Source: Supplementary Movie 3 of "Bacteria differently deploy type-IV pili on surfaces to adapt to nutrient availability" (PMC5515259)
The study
The authors track both poles of thousands of single P. aeruginosa cells on surfaces under different nutrient conditions and ask how cells use type-IV pili, thin retractable appendages at the cell poles, to move.

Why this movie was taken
It is one of a set of representative single-cell examples used to classify surface motion. The cells are most likely the flagella-deficient ΔfliM mutant (strain and medium are not stated for this movie), on glass, in bright field with a 100× oil objective; there is no fluorescent marker. Top left: micrograph, with a yellow line for the trajectory of the tracked cell's leading pole. Top right and bottom left: that pole's velocity along (V||,lead) and perpendicular to (V⊥,lead) the cell body axis, in µm/s, plotted in blue against time; a red dashed line lies at zero. The time axes run 0–2000 s over 400 frames, so about 5 s per frame. No scale bar is shown.

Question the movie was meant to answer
How, if at all, do the tracked cell's position and orientation change over time, and what do its pole velocities look like along and across the body axis?

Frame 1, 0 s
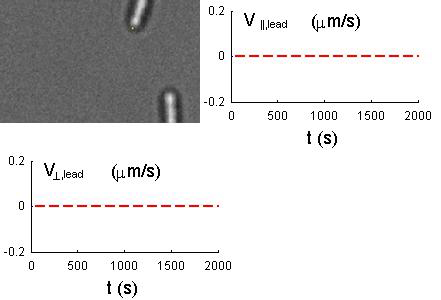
Two rod-shaped *P. aeruginosa* cells are lying flat on the glass: each appears as an elongated rod rather than the round spot of a cell standing on one pole, although the field cuts off part of both. They are well separated from each other, so neither should yet steer the other by contact, but whatever touches the tracked cell's far end lies outside the view.

In work on this species, type-IV pili are built from PilA subunits at the poles. The motor PilB extends them, they stick to the surface, and PilT, helped by PilU, disassembles them at the base, reeling the cell toward the attachment point (PMC12632253). Pili a few nanometres wide are invisible in bright field, so their action must be inferred from how the body moves. If this is the ΔfliM mutant, which lacks a flagellar motor component, flagellar propulsion is ruled out, leaving pili as the likely source of any active motion.

The tracked pole is the marked, inward-facing end of the upper cell. Splitting its velocity by direction tests how pili pull: balanced pulling ahead should give motion along the body, whereas off-axis pulling or sudden release of a tense pilus should swing the pole sideways. Both velocity plots are still empty and no path has been drawn, so this frame shows attachment and starting orientation, but not whether the cell's pili are active.

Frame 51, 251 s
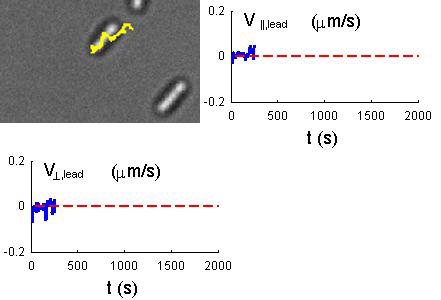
The tracked cell parts end to end from a cell behind it, probably its sister at the end of division, and then crawls away leading pole first. From about 105 s, when its rear end comes into view, until about 195 s the two lie in line, joined across a narrow notch. The marked pole mostly shuffles sideways in this time, with brief perpendicular jerks of about 0.06–0.07 µm/s near the start and near 145 s, while forward speed stays near zero. The notch opens into a clear gap at about 200–210 s, just as the pole begins to advance lengthwise in bursts up to about 0.05 µm/s. By 251 s the pole has travelled a little over one body length and the body has turned to lie more nearly along that path. Type-IV pili reeling in from the leading pole probably supply the pull, and the link to the rear cell may have held them back. End-to-end contact between unrelated cells would look similar, because the field edge hides the rest of the rear cell.

The neighbour shifts a little in another direction, then pivots by roughly 45° with no contact, which argues against flow or stage drift carrying both cells.

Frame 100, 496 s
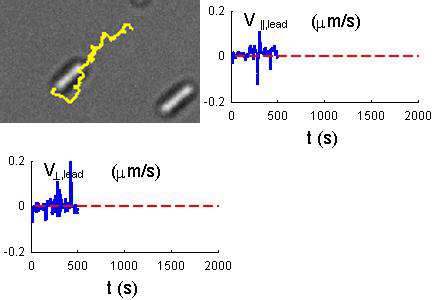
The tracked cell keeps crawling lengthwise until about 456 s, then snaps sideways. Its leading pole advances by nearly one and a half body lengths while the body turns about 15° steeper along its path. Between 456 and 461 s the pole jumps aside and the body swings back by roughly 20°, then largely keeps that heading to 496 s. A turn completed within 5 s after minutes of slow crawling fits a tense pilus letting go so that the remaining pili swing the pole, though a fast pull from one flank could do the same. In other work, ΔfliM cells alternate slow pulling with pilus-driven slingshots faster than 0.09 µm/s (PMC4263163).

Forward velocity stays mostly slightly positive. It is interrupted near 281 s by a backward spike (about −0.12 µm/s), when the whole body slips back by about a fifth of its length, and near 301–306 s by a forward one (+0.1), when it regains this. The largest perpendicular spike, 0.2 µm/s near 421 s, goes with only about 5° of steepening, whereas the snap at 461 s barely registers (about −0.03), so plotted spikes are an imperfect guide to how the body moves.

The neighbour pivots back and forth with little net travel, suggesting opposing or weak pulls. The cell behind, probably the sister, stays back as the gap widens.

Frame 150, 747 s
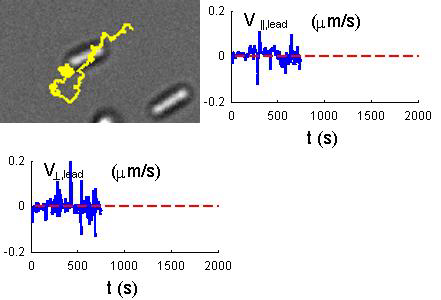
The tracked cell has reversed without turning around. Its marked pole lingers near its farthest point until about 536 s. Then the body backs up along its axis by roughly three-quarters of a body length, and forward velocity turns mostly negative, reaching about −0.08 µm/s near 580 s. Because the backing lasts tens of seconds, it looks more like pili at the opposite pole taking over the pull than one tense pilus recoiling. In other work, reversals follow a switch of pilus extension and retraction activity to the opposite pole under Pil-Chp control (PMC12632253), but nothing here shows that.

From about 620 s net travel stalls: the pole jitters into a tight knot, forward velocity flips sign, and the body rocks, ending flatter. Opposing pulls from both poles, or a tethered marked pole, would fit. Paired perpendicular spikes of about ±0.12 near 540 s and −0.13/+0.08 near 690 s nearly cancel, so they could be brief swings or detection errors.

The neighbour still rocks with little net travel. Another cell enters at about 581 s, crosses the gap and is gone by 637 s, looking short and bright near 612 s as if one end lifted. It moves faster than the crawling seen here, so it is probably loosely attached or drifting.

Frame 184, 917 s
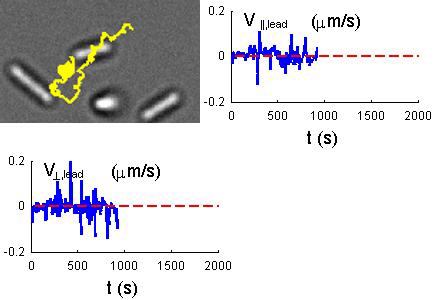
The tracked cell stays stalled and rocks about its knot instead of resuming its crawl. It lunges forward lengthwise by 802 s (about +0.08 µm/s) and the body steepens. A sideways swing of about −0.14 µm/s near 815 s then leaves it flatter, and by 832 s it has backed up. The body slowly steepens again, then the pole swings the same way at about −0.1 µm/s and leaves the knot by 917 s. Slow turning one way and fast swings back would fit tension building in one pilus and releasing suddenly, though a fresh pull from the other flank is equally possible.

A long cell enters and glides lengthwise by about one body length in 85 s without visibly touching the tracked cell, so the stall is specific to that cell. Another cell shows as a round spot, probably standing on one pole, and shifts about as it rocks: it looks elongated near 847 s, is upright again by 862 s, and looks elongated once more by 917 s, as if repeatedly tipping toward the glass. Pili may help tilt it, but nothing here proves it. The original neighbour keeps rocking.

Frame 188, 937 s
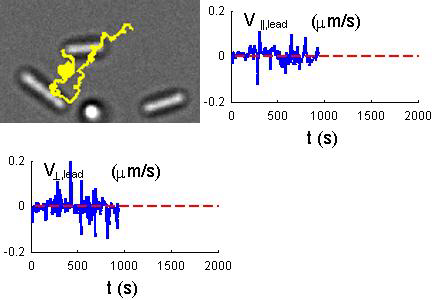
The tracked cell pulls its marked pole clear of the knot and makes a short advance, about a quarter of a body length in 20 s. The trailing end follows while the body flattens further, and forward velocity stays positive at about 0.03–0.04 µm/s, so this is translation as well as pivoting. That suggests a restraint gave way or pilus pull at the marked pole now dominates, although 20 s is too short to call the stall over.

The partly tilted cell stays elongated until 922 s, then appears as a round spot by 927 s and remains so. It has stood back up, as it did by 862 s, so its tipping toward the glass is reversible and repeated. A pilus holding it down may have let go, leaving it anchored by one pole, but thermal motion or fluid forces could also tilt it.

The original neighbour swings flatter, mostly over that same 5 s, so a brief fluid disturbance is possible. The long cell keeps gliding lengthwise, approaching the upright cell without visible contact.

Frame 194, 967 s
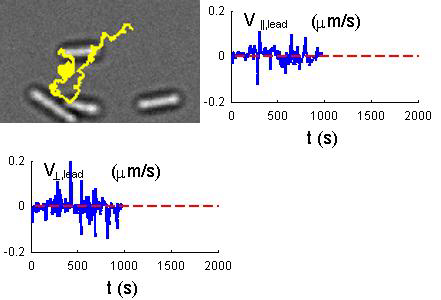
The upright cell lowers itself onto the glass, so its standing posture was temporary. It is still compact at 942 s, clearly elongated from 947 s, and lies as a full rod by 962 s. Gradual tipping over about 20 s would fit polar pili drawing the raised body down, though gravity and adhesion along the flank could do the same.

The long cell swings flatter around 947 s as the other begins to tip, before bodies clearly touch, then steepens again while still advancing. By 962–967 s the two lie end to flank in apparent contact. The newly landed cell swings to the opposite tilt and shifts toward its partner, so contact or pili gripping the neighbour probably help reorient both.

The tracked cell, away from this pair, slows: its marked pole creeps only slightly forward and both velocities sit near zero. The short advance has therefore not become a sustained crawl. The original neighbour flattens and shifts slightly lengthwise.

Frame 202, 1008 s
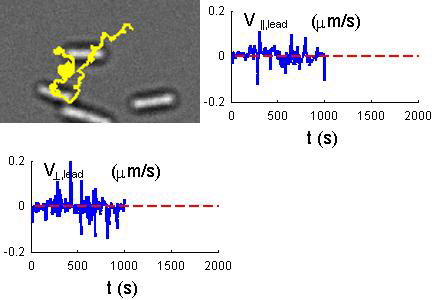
The tracked cell loses its small advance in a rapid backward slip. Its marked pole creeps forward until about 992 s, then the whole body slides back along its axis by 1003 s, with forward velocity dipping to about −0.11 µm/s but perpendicular velocity only about +0.03. Such a slow gain and quick loss suits a pilus at the marked pole letting go, perhaps with the opposite pole still pulling, though a burst of pulling from that opposite pole alone would look similar.

The touching pair turns from end-to-flank contact to nearly side by side by 982–992 s, then shears apart: the long cell keeps gliding the way it was heading while the shorter one slides the opposite way and steepens. Flank contact probably aligned them. Their opposed motion argues against flow or drift, and fits each cell pulling on the glass or pili gripping the partner.

The original neighbour shifts slightly lengthwise, opposite to the tracked cell's slip, so stage drift cannot explain that slip.

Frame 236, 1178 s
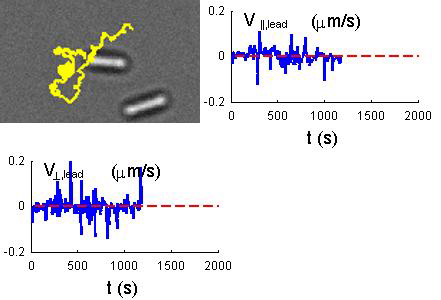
The tracked cell now backs up persistently, moving a little over half a body length along its axis with its marked pole trailing. A single release would give one brief recoil, so this favours pili at the opposite pole pulling, possibly also during the slip near 1003 s. Forward velocity stays mostly just below zero, with one dip to about −0.06 µm/s near 1090 s, so progress is slow and uneven.

While backing, the body tilts gradually by nearly 20° through 1148 s, then by 1178 s swings flatter by about 10°: the marked pole moves sideways while the opposite pole shifts little across the axis. The perpendicular spike of about +0.17 µm/s near 1170–1178 s matches this turn, so it is probably real. Slow tilting and a fast return suggest a tense pilus at the marked pole let go, though an off-axis pull could also do it.

The former partners keep moving apart. The shorter one leaves by about 1093 s, while a cell that is probably the long one travels on along the field edge and passes close to one end of the original neighbour near 1118–1128 s before leaving by about 1148 s. The neighbour barely turns as it passes and shifts slightly the opposite way to the tracked cell, again arguing against drift.

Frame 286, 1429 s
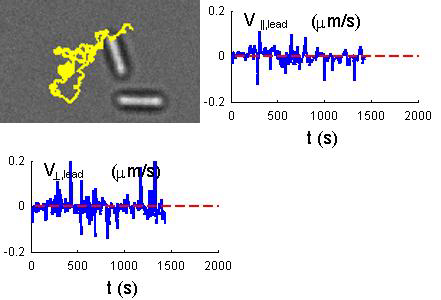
The tracked cell stops its sustained backing and turns on the spot, steepening by about 60°. Its marked pole sweeps a wide arc back to a stretch of its outward path while the opposite pole moves much less, so that opposite end is probably held, perhaps by pili or body adhesion, while pili at the marked pole pull to one side. The turn comes in two phases, from about 1218 to 1303 s and from 1343 to 1429 s. At 1263 s the marked end looks faint and out of focus, suggesting that it briefly lifted before settling again.

The slow turning mostly gives slightly negative perpendicular velocity, interrupted by opposite spikes of about +0.07 and then up to 0.2 µm/s near 1320–1330 s. The largest coincides with a forward-velocity dip to about −0.1, but the body shows no matching jump or turn at that moment, so a pole-detection error is more likely than a slip.

The neighbour rocks without visible contact, so contact did not steer the turn.

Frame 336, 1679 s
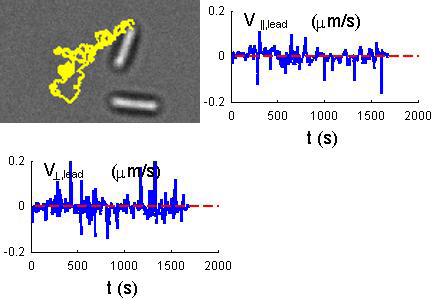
The tracked cell first loses ground, then crawls marked pole first again, retracing its outward route until that pole is back near where the track began. It swings flatter by 1469 s and recovers by 1514 s, backs toward the neighbour by 1554 s, then advances by about half a body length and turns through about 30° by 1679 s. The opposite end follows in the advance, so this is translation as well as pivoting. Pili at the marked pole probably regain the pull, so long excursions can leave almost no net displacement.

At 1554 s the tracked cell's opposite end nearly or actually touches the neighbour. Contact could have nudged either cell, but the retreat is not proof of it.

Forward velocity reaches about +0.06 µm/s near 1555 s, and perpendicular velocity about +0.12 near 1545 s. The sharp backward spike near 1605 s (−0.16) has no matching step at the opposite end, so it is probably not a recoil of the whole body. A brief lift of the marked end, which looks fainter at 1639 s, or a detection error would explain it better.

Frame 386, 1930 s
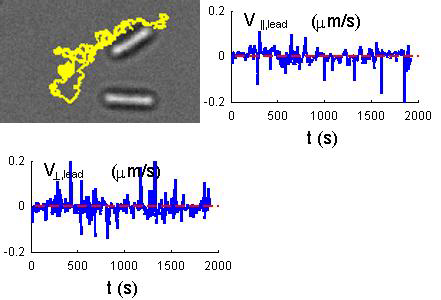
The tracked cell keeps crawling marked pole first past its starting point onto new surface, then loses much of the gain. Through 1845 s the opposite end follows by about half a body length as the body swings roughly 30° flatter, mostly by 1755 s. Forward velocity stays mostly slightly positive and perpendicular velocity slightly negative, suggesting a slow, off-axis pull by pili at the marked pole.

Near 1855 s forward velocity drops to at least −0.2 µm/s (the axis limit), with a sideways spike of about +0.1. Unlike at the dip near 1605 s, the body really moves: it slides back by about a tenth of its length in 10 s and lies about a quarter body length back by 1890 s. That first step is much smaller than the plotted speed implies, so the spike probably includes pole-detection error. A tense pilus at the marked pole may have let go. Because the backing continues to 1930 s with mostly negative forward velocity, pili at the opposite pole probably contribute.

The neighbour rocks through roughly 10–15° with only a small net shift and no visible contact, so it did not push the tracked cell back.

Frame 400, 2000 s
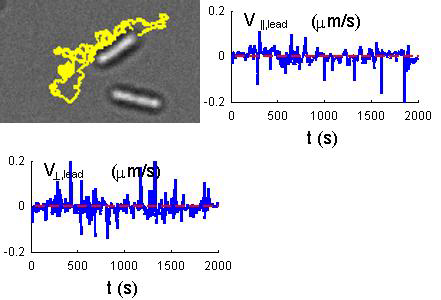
The tracked cell keeps backing up along its axis, marked pole trailing, by roughly 40% of a body length in 70 s. It moves steadily while forward velocity stays slightly negative (about −0.01 to −0.03 µm/s), perpendicular velocity sits near zero and the body steepens by no more than about 5°. Sustained lengthwise retreat with no new recoil spike strengthens the case that pili at the opposite pole are now pulling, rather than the marked pole merely releasing. The marked pole has given back the gain it made before the slip near 1855 s.

The neighbour tilts by about 10–15°, mostly by 1955 s, and creeps slightly the other way, again arguing against drift. No contact is visible.

Over the whole record, this cell crawls, stalls, pivots and reverses, with pole velocities mostly near zero and brief spikes. Each reversal happens without turning around, but the slower turns add up until the body faces nearly the opposite way. That pattern suggests intermittent, shifting pulls from both poles, although the pili themselves are never seen.

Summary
*P. aeruginosa* type-IV pili extend from the poles, attach and retract, pulling the body along; they are invisible here, so their action is inferred. The tracked cell parts from a cell behind it, probably its sister, at about 200–210 s and crawls marked pole first until about 456 s. It snaps aside by roughly 20° within 5 s, backs up from about 536 s, then stalls and rocks around a tight knot from about 620 s. It briefly advances near 937 s, slips back by 1003 s and retreats through 1178 s. Between about 1218 and 1429 s it pivots roughly 60° while the opposite end moves much less. It then backs toward the neighbour by 1554 s, crawls marked pole first past its starting point by 1845 s, slips near 1855 s and backs up to 2000 s. Pulls shifting between the poles, with occasional sudden releases, would explain this, and the authors' legend classes the cell as bipolar-attached and wiggling. Neighbours move independently, arguing against flow or drift. Individual reversals happen without turning around, but the turns accumulate until the cell faces nearly the opposite way. The cells also grow: the neighbour lengthens by about a third.

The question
The movie answers the descriptive question clearly. The marked pole makes a long excursion and ends near its start, although the body now lies on the other side of that pole, roughly a body length away. The frames at 0, 747, 967, 1429 and 2000 s show the marked end pointing successively around the compass, a net turn of roughly 210°. The completed plots show both velocities mostly within about ±0.05 µm/s, with brief spikes. The largest lengthwise spike is backward near 1855 s (at least −0.2); the largest sideways ones reach 0.2 near 421 and 1320–1330 s. Spikes and body movements do not match one to one: those near 1320–1330 and 1605 s have no matching body step, that near 1855 s exceeds the visible slip, and the snap at 461 s barely registers. In the authors' companion movie, a ΔfliCΔpilA cell stays in place with both velocities on zero for 1500 s, which supports pili as the source of motion. Which pole pulls at each moment is only inferred.

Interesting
First, the tracked cell's net turning runs mostly one way. This could reflect asymmetric pilus placement or anchoring, or chance. I am confident of the turn but not of any bias; signed rotation in many cells, with and without *pilA*, would test it.

Second, a neighbouring cell tips partly down near 847 s and again by 917 s, stands up each time (by 862 and 927 s), then lies flat by 962 s. Surface posture is therefore reversible, perhaps as pili attach and release. The posture change is fairly clear, the cause uncertain. Fluorescently labelled pili and faster imaging, with *pilA* and *pilT* mutants, could separate pilus action from thermal motion or adhesion.

Third, two cells meet end to flank near 962–967 s, align by 982–992 s, then slide in opposite directions. Flank contact may align them, and pili may grip the partner. Apparent contact is likely, the grip speculative. Mixing labelled piliated cells with *pilA* mutants would show whether one or both need pili.

